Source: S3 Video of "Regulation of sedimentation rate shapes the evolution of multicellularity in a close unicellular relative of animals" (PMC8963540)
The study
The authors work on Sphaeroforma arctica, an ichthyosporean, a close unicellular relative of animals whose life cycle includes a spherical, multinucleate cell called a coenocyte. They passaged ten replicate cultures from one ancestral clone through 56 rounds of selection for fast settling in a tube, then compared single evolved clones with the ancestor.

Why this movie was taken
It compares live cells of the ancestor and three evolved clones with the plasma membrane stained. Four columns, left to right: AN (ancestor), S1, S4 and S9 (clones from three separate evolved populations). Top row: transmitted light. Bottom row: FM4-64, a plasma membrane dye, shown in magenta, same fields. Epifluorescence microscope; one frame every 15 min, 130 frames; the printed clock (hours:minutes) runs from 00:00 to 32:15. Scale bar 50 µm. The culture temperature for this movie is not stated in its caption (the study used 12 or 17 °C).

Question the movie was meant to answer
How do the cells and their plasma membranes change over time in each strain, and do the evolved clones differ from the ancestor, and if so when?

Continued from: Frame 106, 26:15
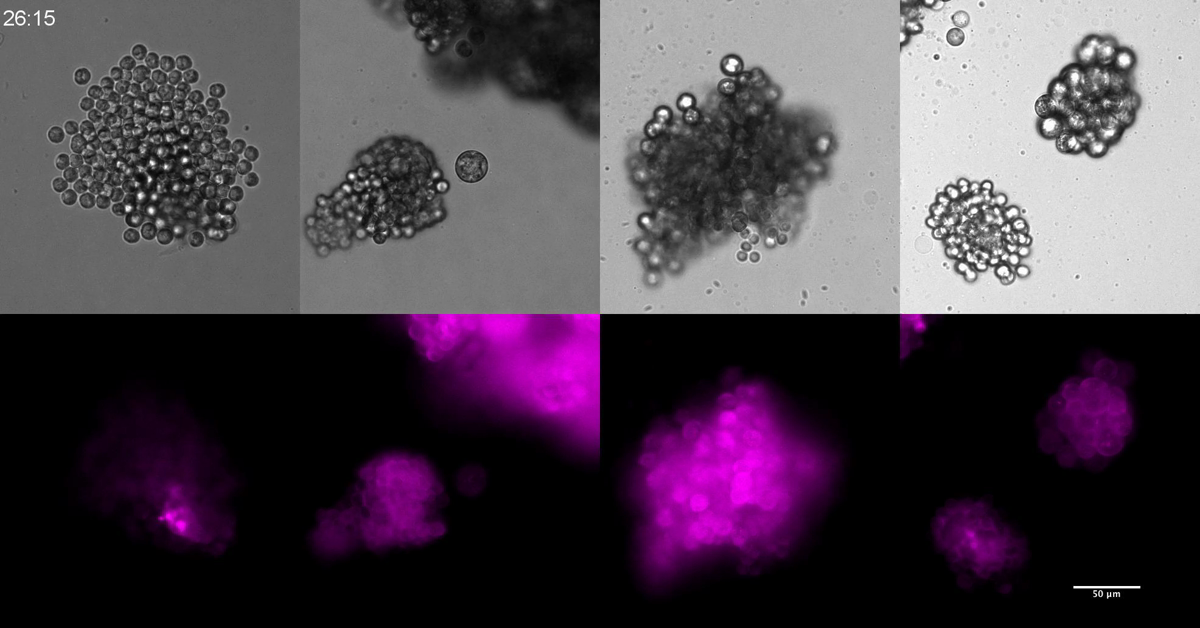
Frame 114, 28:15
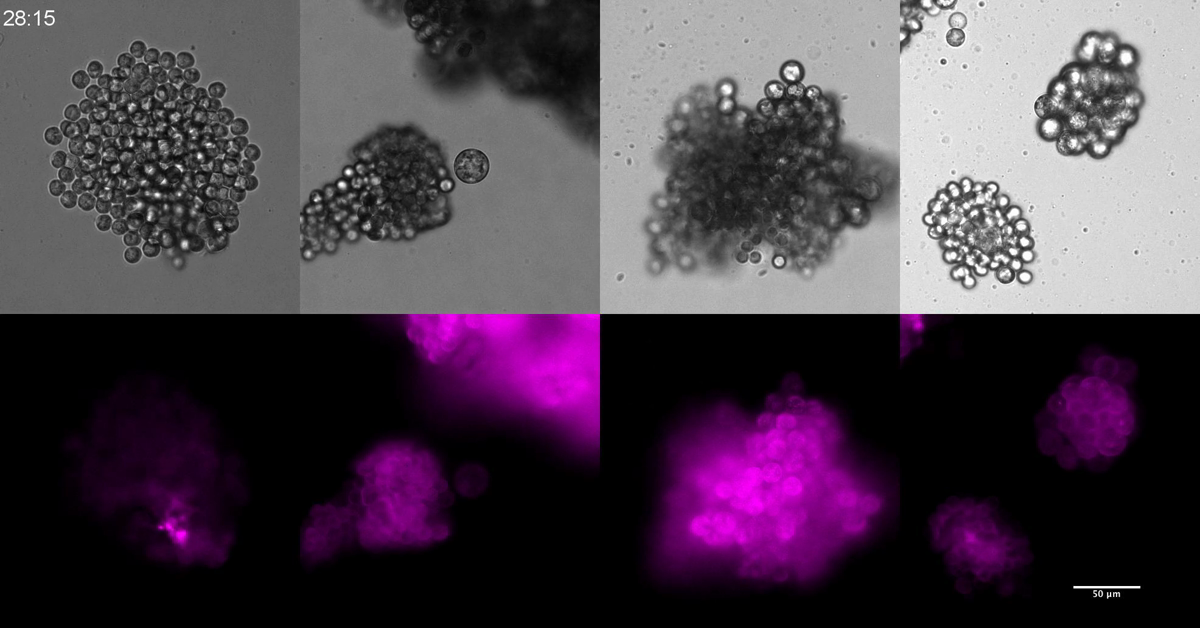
With daughter release complete in the cells we can follow, the system settles into slow growth and rearrangement, and the difference in cohesion persists. The ancestor's daughters remain individually outlined in a broad, loose sheet, about 160-170 µm across, as some gaps close and the cells enlarge slightly, to about 12 µm. They have loosened rather than dispersed, so in still medium, lying close together does not prove adhesion.

The evolved clones stay in compact masses. S4 shows this mechanically: its uppermost cells move over 40 µm sideways in two hours, fastest between 26:30 and 27:00, the upper-left cells about 30 µm in the same direction and the lower-left cells about 15 µm, while a few small cells at the lower edge do not move. Such graded, coordinated motion suggests that the mass slowly rolls or settles as one connected body, and that the small cells are not attached to its moving part. FM4-64 resolves more round daughters there, mainly because others have come into focus. S1's recently opened mass extends a lobe but does not break apart, and S9's masses barely change. S1's loose cell reaches about 28 µm, consistent with a young coenocyte growing again.

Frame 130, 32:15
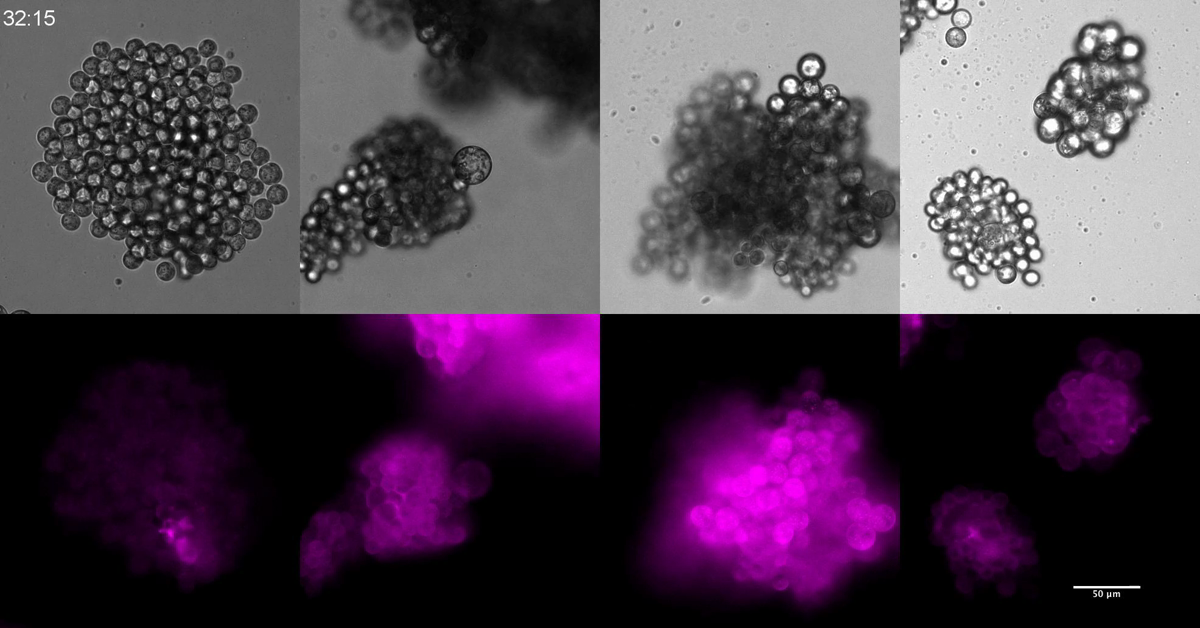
The released daughters are growing into the next generation of coenocytes, and the evolved clones' daughters do so while still clustered. The ancestor's daughters enlarge from about 12 to 14-15 µm and their sheet widens from roughly 160 to 190 µm. Cell growth accounts for most of this spread, so they lie side by side in a thin layer without dispersing on their own. S4 and S9 daughters enlarge within compact, piled masses that shed no obvious cells. The upper S9 mass, opened some nine hours before its neighbour, contains the larger daughters, some near 20 µm, as expected if growth resumes after release. No new furrowing is visible.

S1's loose cell reaches about 30 µm and now touches the enlarging mass, but contact alone does not show adhesion.

This supports incomplete separation of sisters as the probable origin of the coenocyte clumps present at the start. Neither the molecular link nor its strength is visible, and one ancestral coenocyte cannot settle timing.

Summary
*Sphaeroforma* grows as a walled coenocyte, partitions its cytoplasm into many cells, then opens and releases them. From 00:00 to about 10:00 all strains enlarged without visible partitions; the ancestor went from about 45 to 57 µm and free S1 and S9 cells from about 37 to 47 µm. FM4-64 then brightened and became honeycombed or radially streaked in some S1, S4 and S9 cells, consistent with plasma membrane growing inward between nuclei. Coenocytes opened by 13:15 in S1, 15:30 in S4 and 16:30 in S9, with more following through 22:00. The ancestor showed the same honeycomb from 21:45. It, the lone S1 cell and the lower S9 cell then narrowed as FM4-64 rose steeply (22:30 to 23:00), swelled again, and opened by 25:15, 24:45 and 25:30. Openings took a single 15-minute interval, about 2¼ to 3 hours after partitioning, so the wall probably yields suddenly in a separate, later step. Ancestral daughters spread into a loose sheet, whereas most evolved daughters stayed packed. By 32:15 daughters were enlarging, apparently starting the next cycle.

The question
The movie answers it partly. Up to opening, the isolated cells of ancestor and clones behave alike: growth, arrest, an inward-moving dark front in some, then membrane infolding, a brief narrowing, swelling and rupture. The clear difference comes at daughter release: ancestral cells cover more than four times the coenocyte's area within an hour, while isolated S1 and S9 sisters cover about twice theirs and stay compact to 32:15. This points to incomplete separation after cellularization, with clumps at 00:00 probably inherited from an earlier cycle. A companion transmitted-light movie of other cells from these strains shows the same contrast. Cohesion is not absolute, since one S4 body released about fifteen small separate cells (22:45 to 24:00). Clumped cells of the clones opened up to 12 hours before the ancestor, but timing is unresolved, because only one ancestral coenocyte was followed and clones varied internally. Still medium does not test attachment strength, and no molecular link is visible.

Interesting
Commitment does not track size. The ancestor, lone S1 and lower S9 cells entered the narrowing step within about half an hour of each other at roughly 66, 59 and 55 µm, yet the upper S9 cell stopped near 47 µm and opened nine hours before its neighbour. Nuclear cycles in this species run on a timer independent of size (PMC6013282), so cell age or nuclear number might set the moment; imaging labelled nuclei in many single cells would test this.

The coenocytes narrow as membrane folds in, then swell until the wall breaks; the ancestor's volume falls by about a fifth and then rises by about a third. Contraction followed by osmotic swelling of daughters is a guess. Changing medium osmolarity or inhibiting myosin would separate the two.

A free-edged S4 coenocyte lost roughly half its volume in the same interval that its neighbour opened (15:30). One cell's rupture may damage another attached to it, a possible cost of living in clumps; I am unsure, as it happened once. A viability dye would help. A similar stain could clarify the FM4-64 focus that grows inside the lower S9 coenocyte well before opening, and the one left among the ancestor's daughters.

